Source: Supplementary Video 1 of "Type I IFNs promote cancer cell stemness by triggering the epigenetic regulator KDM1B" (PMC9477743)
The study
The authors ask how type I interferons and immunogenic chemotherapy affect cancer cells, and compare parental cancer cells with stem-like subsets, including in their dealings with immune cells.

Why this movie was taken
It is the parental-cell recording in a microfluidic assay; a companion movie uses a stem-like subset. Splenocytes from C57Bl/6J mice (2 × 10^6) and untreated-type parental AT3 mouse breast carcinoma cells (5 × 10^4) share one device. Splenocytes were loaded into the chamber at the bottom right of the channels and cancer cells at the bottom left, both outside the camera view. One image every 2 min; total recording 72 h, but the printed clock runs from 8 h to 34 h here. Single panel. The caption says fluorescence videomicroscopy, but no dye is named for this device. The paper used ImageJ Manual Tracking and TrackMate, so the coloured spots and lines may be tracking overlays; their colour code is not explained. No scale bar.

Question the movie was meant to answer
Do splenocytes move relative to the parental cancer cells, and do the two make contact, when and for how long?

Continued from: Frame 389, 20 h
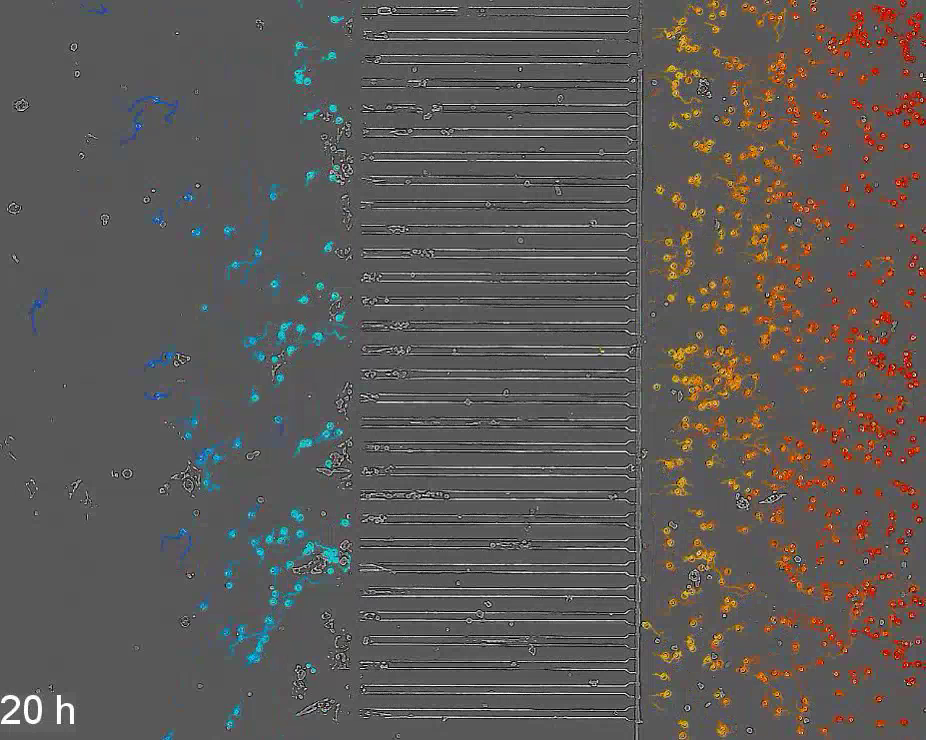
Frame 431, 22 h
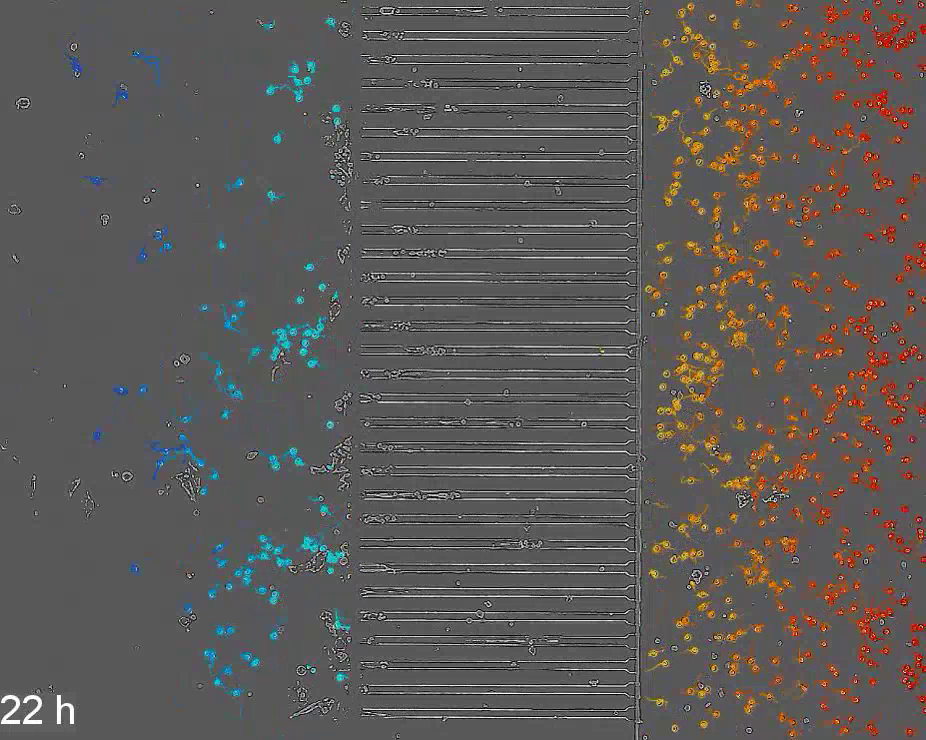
Splenocytes and AT3 cells now meet inside the channels from opposite ends. The slowest of the followed splenocytes completes its passage after about four hours and merges with the outline of the AT3 cell at the tumour end, and at least two more enter and move tumourward in other channels. Probable AT3 cells push the other way: in one channel near the middle of the array, a chain of bodies extends several cell widths deeper toward the splenocyte side. Those in others shift less, consistent with adhesive, actin-driven invasion of confined space.

In that same mid-array channel a small round cell lying against the leading AT3 body detaches and travels more than ten cell widths back toward the splenocyte side in under an hour. It moves against the direction taken by the other travellers, so it must be crawling under its own power, and its contact was reversible.

At the splenocyte edge, loose groups drift, merge and open gaps beside the wall. During the second half of the interval, splenocytes collect along the stray spindle and its rounded companion, and several stay close at 22 h. If the spindle is an AT3 cell, this could be contact, but its identity remains uncertain and chance crowding could produce it.

In the tumour chamber, the small cells wander on short, kinked paths, with little drift left. The knot beside the elongated AT3 cell persists without visible killing.

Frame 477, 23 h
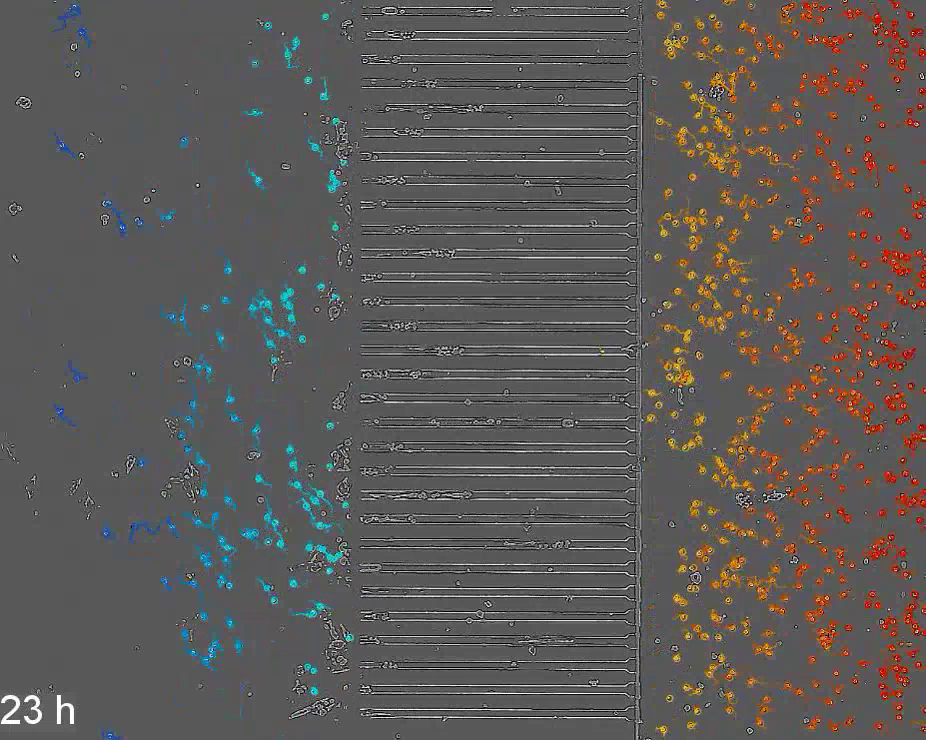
The splenocytes keep feeding into the channels while those already across redistribute among the AT3 cells. One that entered at 19 h finishes its passage beside the AT3 cell at the tumour end, two enter one after another in a mid-array channel, and others are under way in at least two more, nearly all heading tumourward.

In the tumour chamber, the open floor in the upper half thins while several cells collect beside the upper AT3 cluster in roughly the last half hour. In the lower half, the tight groups loosen into a broader scatter. Many trails there become longer and share an oblique slant, and about half of the cells now move toward the upper end, opposite to the earlier stream. Weak flow with reversed direction, on top of individual crawling, would explain this; a chemical cue that reversed across the whole chamber is less likely. The elongated AT3 cell with the persistent knot now looks more compact; retraction or overlying cells could explain this, and death is not evident.

Probable AT3 cells gain another cell width or two toward the splenocytes in several channels, and more in the mid-array one, continuing their slow invasion. At the splenocyte edge, cells crowd around two larger, irregular unmarked bodies, which could be adherent myeloid cells or stray AT3 cells; contact with tumour cells is therefore possible but unproven. The stray spindle persists, weakening the earlier suggestion of retraction.

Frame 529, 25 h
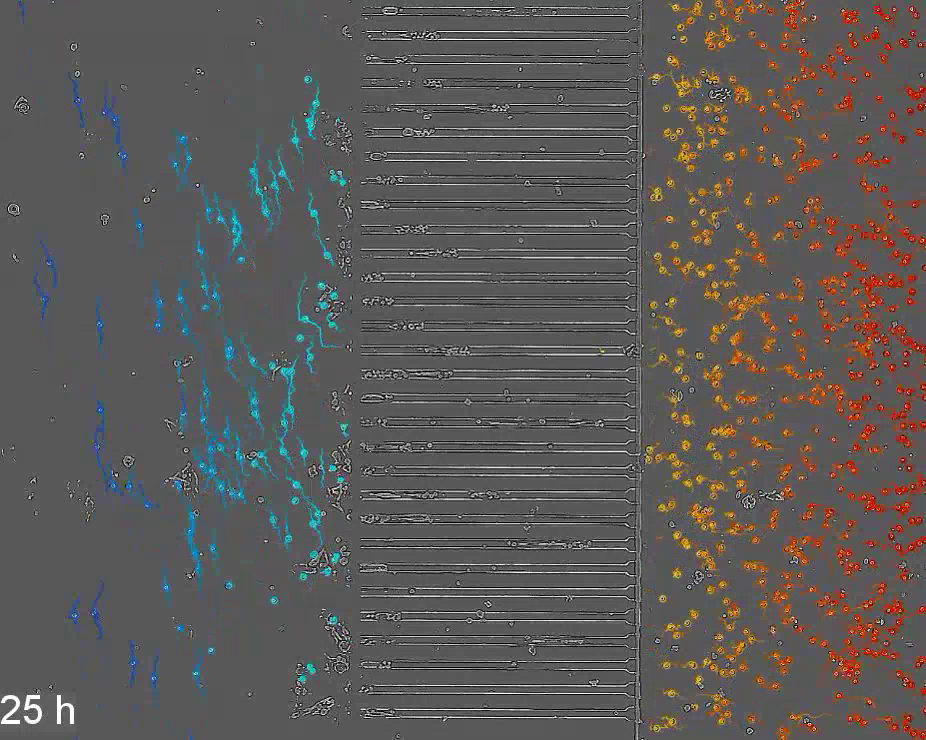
The splenocytes in the tumour chamber now drift together toward the upper end, opposite to their stream of 15–19 h. Groups start slowly, then move several times faster, their short kinked trails becoming long and parallel to the row of mouths. Cells spread over the whole floor speed up together while adherent AT3 cells hold position and the splenocyte chamber gains no such drift, so renewed slow flow in reversed direction is likelier than a chemotactic response.

Drift does not clear every cell. A few remain around the lower AT3 cell, several sit on an AT3 cluster near mid-chamber, and the first marked cells settle against the spread AT3 group deeper in the chamber, consistent with adhesion; no killing is visible.

Crossing continues in the channels. A pair of splenocytes travels one behind the other along a mid-array channel, and one near the upper end closes on the front of the AT3 cell invading toward it. Probable AT3 cells extend further in several channels, some within a few cell widths of the splenocyte end, and an unmarked body of unclear identity enlarges at one mouth there. The splenocytes reshuffle into a more even scatter beside the wall, passing close to the stray spindle and its companion.

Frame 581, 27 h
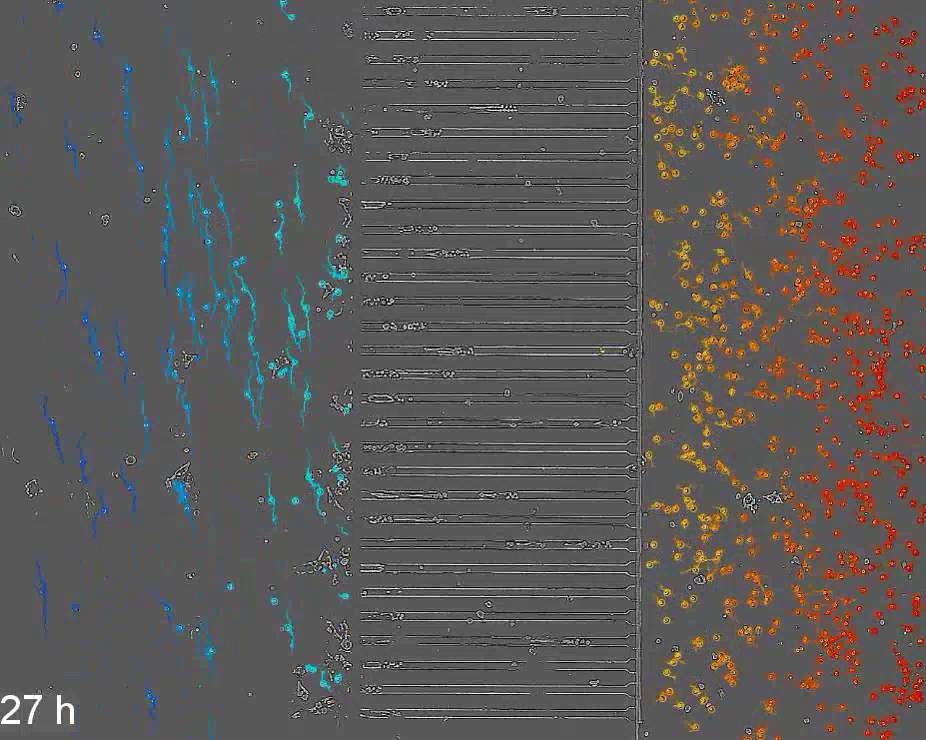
Splenocytes now dwell on AT3 cells while others are swept past. Drift toward the upper end carries the loose cells steadily along; a few leaders leave the field and the lower floor empties, yet the total falls only slightly because new ones keep coming, many of them from the mouths. Adherent AT3 cells stay fixed, still favouring slow flow over chemotaxis.

That drift tests adhesion. A compact group forms against the spread AT3 cells deeper in the chamber and holds for over an hour, and others remain at upper mouth clusters. An unprocessed close-up of this site, starting in this interval, shows about half a dozen small round cells nestled between several spread tumour cells. The long-lived knot at the lower AT3 cell has largely gone, so its attachment was reversible. No killing is visible yet.

In the channels, the pair of splenocytes followed since 23 h reaches the AT3 cell near the tumour end, and near the upper end another meets the leading tip of an invading AT3 cell. These are contacts with splenocytes followed from their own chamber. In two or three channels, probable AT3 cells edge closer to the splenocyte side, one nearly reaching the mouth. The enlarged body at another mouth becomes smaller, with separate bodies just inside, but identity and entry are unclear.

Beside the wall, splenocytes regroup into patches with a wide gap, and a tight cluster forms beside one stray irregular body, through either contact or homotypic adhesion.

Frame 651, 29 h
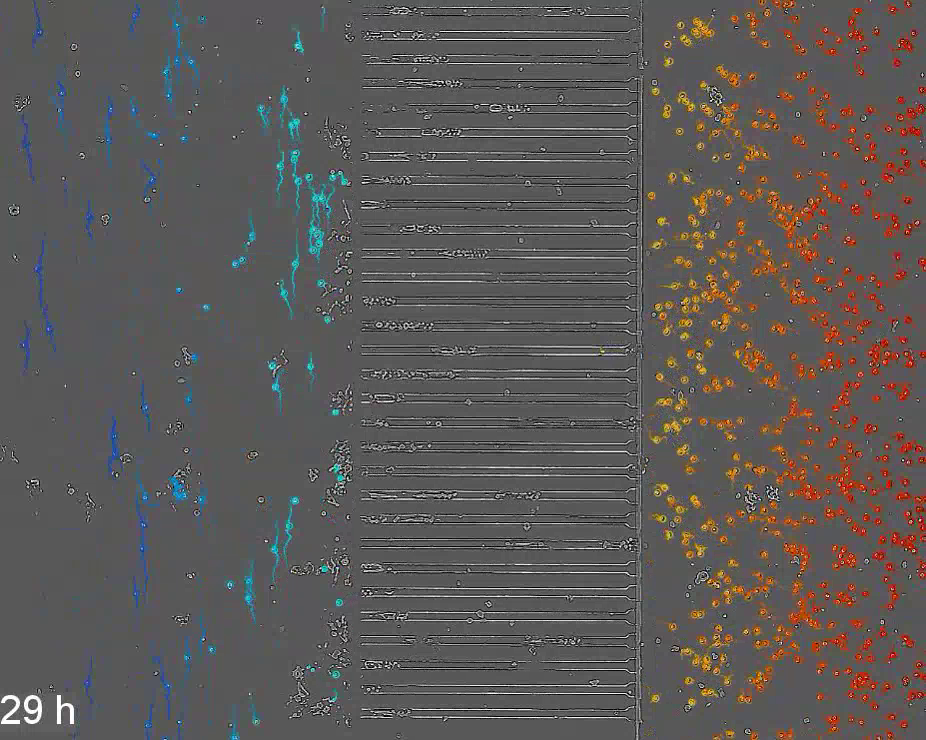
The first AT3 cell now appears to die in the tumour chamber. Beside the deeper AT3 group, a small spread cell that splenocytes had been passing and touching pulls in its edges at about 27 h, becomes a dense round body within minutes, and shrinks to a small remnant with fragments over the next half hour. Rounding for division would not leave a shrunken remnant, so death is likelier, but no death marker is present and one cell cannot show that the splenocytes caused it. The neighbouring AT3 group, with about half a dozen splenocytes still lodged among its cells, stays spread.

Crossing goes on: a splenocyte that entered at 21 h ends its long passage at an AT3 cell near the tumour end, and new ones enter in at least three channels. Probable AT3 cells have meanwhile pushed to the splenocyte end of two channels in the lower half of the array. Their bodies reach the narrow mouths, though none clearly emerges. In an upper channel, a spindle becomes several rounded bodies; rounding or division is possible. A few splenocytes lie within about two cell widths of one occupied mouth, without visible touch. Away from the wall, their patches loosen into a more even scatter, and the tight cluster near a stray irregular body disperses, as transient contact or homotypic adhesion would allow.

Drift toward the upper end persists and free small cells thin, although some remain in the lower part and others accumulate beside the upper mouths.

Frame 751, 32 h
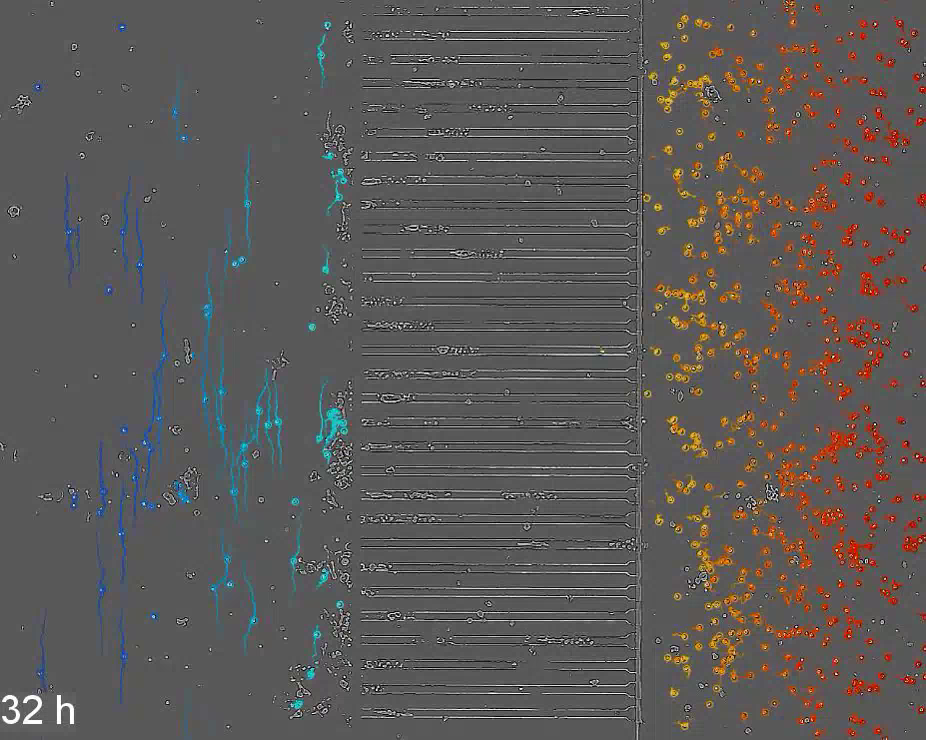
A second AT3 cell collapses, this time in the middle of lasting splenocyte contact. In the deeper AT3 group, about half a dozen splenocytes remain lodged between the spread cells throughout, so contact there now exceeds six hours. At about 32 h one of the elongated AT3 cells that they touch rounds up within minutes into a dense, irregular body. So abrupt a retraction fits lethal injury, perhaps by cytotoxic lymphocytes, but detachment without death cannot be excluded yet and no death reporter is present.

Channel traffic is at its busiest. At least seven splenocytes are followed tumourward, several covering most of a channel in one to three hours and stopping at the AT3 cell inside. A group also enters the tumour chamber from beyond its lower end and travels about half its length in under two hours, so supply comes both through visible channels and from outside the field. The shared heading toward the upper end still fits slow flow. Some passing cells stop: at a mid-chamber mouth cluster, a few marked cells grow into a tight knot of about ten, which shifts a few cell widths along the AT3 cells, as renewable adhesion or crawling would allow.

In the upper channel, the rounded bodies flatten again, arguing against death there. In a mid-array channel the AT3 front settles at the splenocyte-side mouth and ends in a fork by about 31 h. Splenocytes beside the wall reshuffle around a widening gap.

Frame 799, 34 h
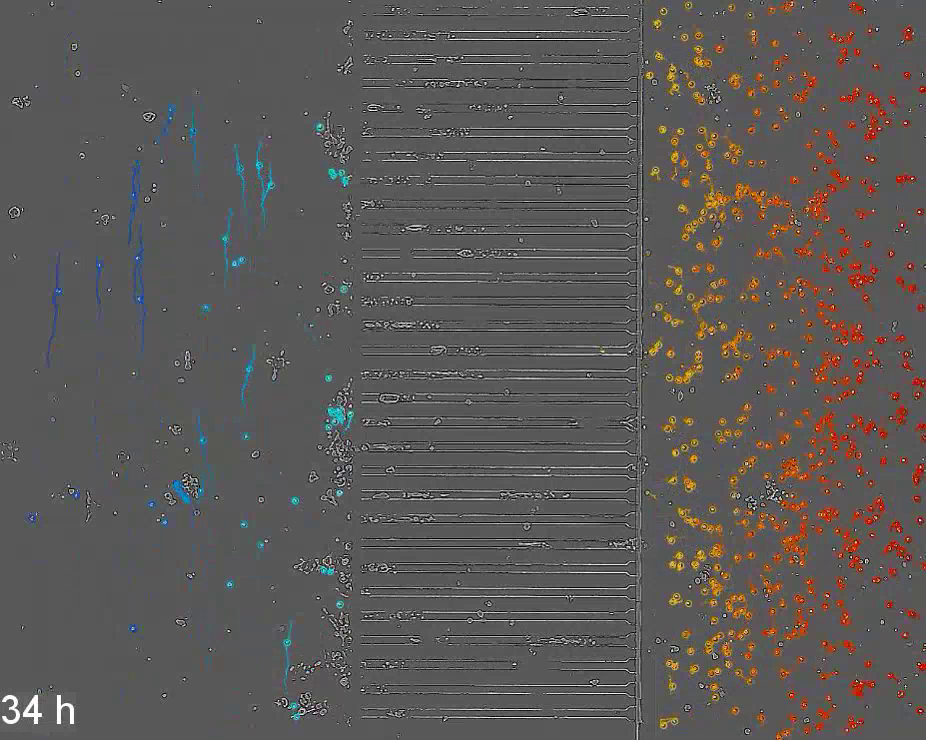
Splenocyte contact with AT3 cells now ends in further tumour-cell collapse. In the deeper group, the cell that rounded at about 32 h breaks into small pieces, and at about 33 h the larger spread AT3 cell beside it draws in and becomes a shrunken, blebbed mass. The splenocytes stay lodged against both, so contact here has lasted about nine hours. Blebbing and fragmentation fit apoptosis and make killing by attached splenocytes the likely reading, although spontaneous death or toxic culture conditions could give the same picture. A lone spread AT3 cell close by, merely brushed by passing splenocytes, keeps its shape, so the loss is not general.

In the channels, splenocytes keep moving tumourward; near the lower middle, one enters and runs straight to the tip of an invading AT3 cell. The forked AT3 front at a mid-array mouth stays where it was, and one splenocyte comes within about a cell width of it about three-quarters of the way through the interval, but none remains there by 34 h.

In the tumour chamber, free cells drift on and thin, while several on the open floor stay put, probably stuck to the substrate. Small cells still cling to the mid-chamber mouth cluster. By the end of the clock shown, channel crossing and sustained splenocyte–AT3 contact are both visible; that contact kills is probable but not proven.

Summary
The device joins an AT3 chamber to a splenocyte chamber through narrow channels. At 8 h the populations are largely separate. From 8 to about 14 h, splenocytes spread inward at a steady pace as a broad front of individually crawling cells. From about 15 h they fill their chamber up to the channel wall, and from 16 h they are seen entering the channels. About thirty are then followed inside, nearly all toward the tumour side, taking from half an hour to four hours; others pass too fast to follow. Marked cells on the tumour side rise from none before 13 h to about a hundred by 23–25 h and fall to about half that by 34 h.

On the tumour side, the splenocytes drift toward the lower end until about 19 h, wander around 20–22 h, and drift toward the upper end from 23 h on. Slow, reversing flow best explains this, with crawling added.

AT3 cells adhere, elongate and invade the channels from their own end; a few reach the splenocyte side by 29–31 h. Some splenocytes stay on AT3 cells for hours. Near one such group AT3 cells shrink or fragment at about 27, 32 and 33 h.

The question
Yes, they move and they meet. The splenocytes cross toward the parental cells (16–34 h). Their first likely encounters are brief passes from 13 h; contact inside channels starts at about 17 h, when a followed splenocyte reaches a probable AT3 cell and stays. In the tumour chamber, a knot lasts from about 17 h to at least 23 h, and a group at the deeper AT3 cells lasts from about 25 h to the end, about nine hours. The tumour cells there collapse during contact.

Attraction is not proven. Dispersal from a crowded reservoir and slow flow through the channels would also bring cells across. However, in the companion recording with stem-like cells, far fewer splenocytes enter the view, they near the channels only late, and no marked cell appears in the tumour chamber by 34 h. That contrast supports attraction by parental cells, if loading and flow were equal in the two devices. In a related chip, blood mononuclear cells also migrate through microchannels toward treated breast cancer cells (PMC5630614).

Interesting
AT3 cells that splenocytes touch retract, bleb and fragment, while a nearby lone AT3 cell keeps its shape to 34 h. Cytotoxic lymphocytes or NK cells could do this, or the cells could be dying anyway. I am fairly sure of the collapse and moderately sure that contact causes it. A caspase reporter, AT3 cells alone, and depletion of T or NK cells would test it.

Splenocytes travel one way through the channels, but at very different speeds. Some go back and forth beside an AT3 cell and one crawls back, so they are active; the fastest transits exceed usual lymphocyte speed and suggest flow. I am confident of the direction and unsure of the driving force. Tracer beads and equalised reservoirs would separate flow from chemotaxis, as would blocking chemokine receptors.

AT3 cells invade the same channels toward the splenocytes. This could be intrinsic confined migration or attraction to splenocyte products. I am fairly sure of the invasion, but not of its cause; repeating it without splenocytes would tell.

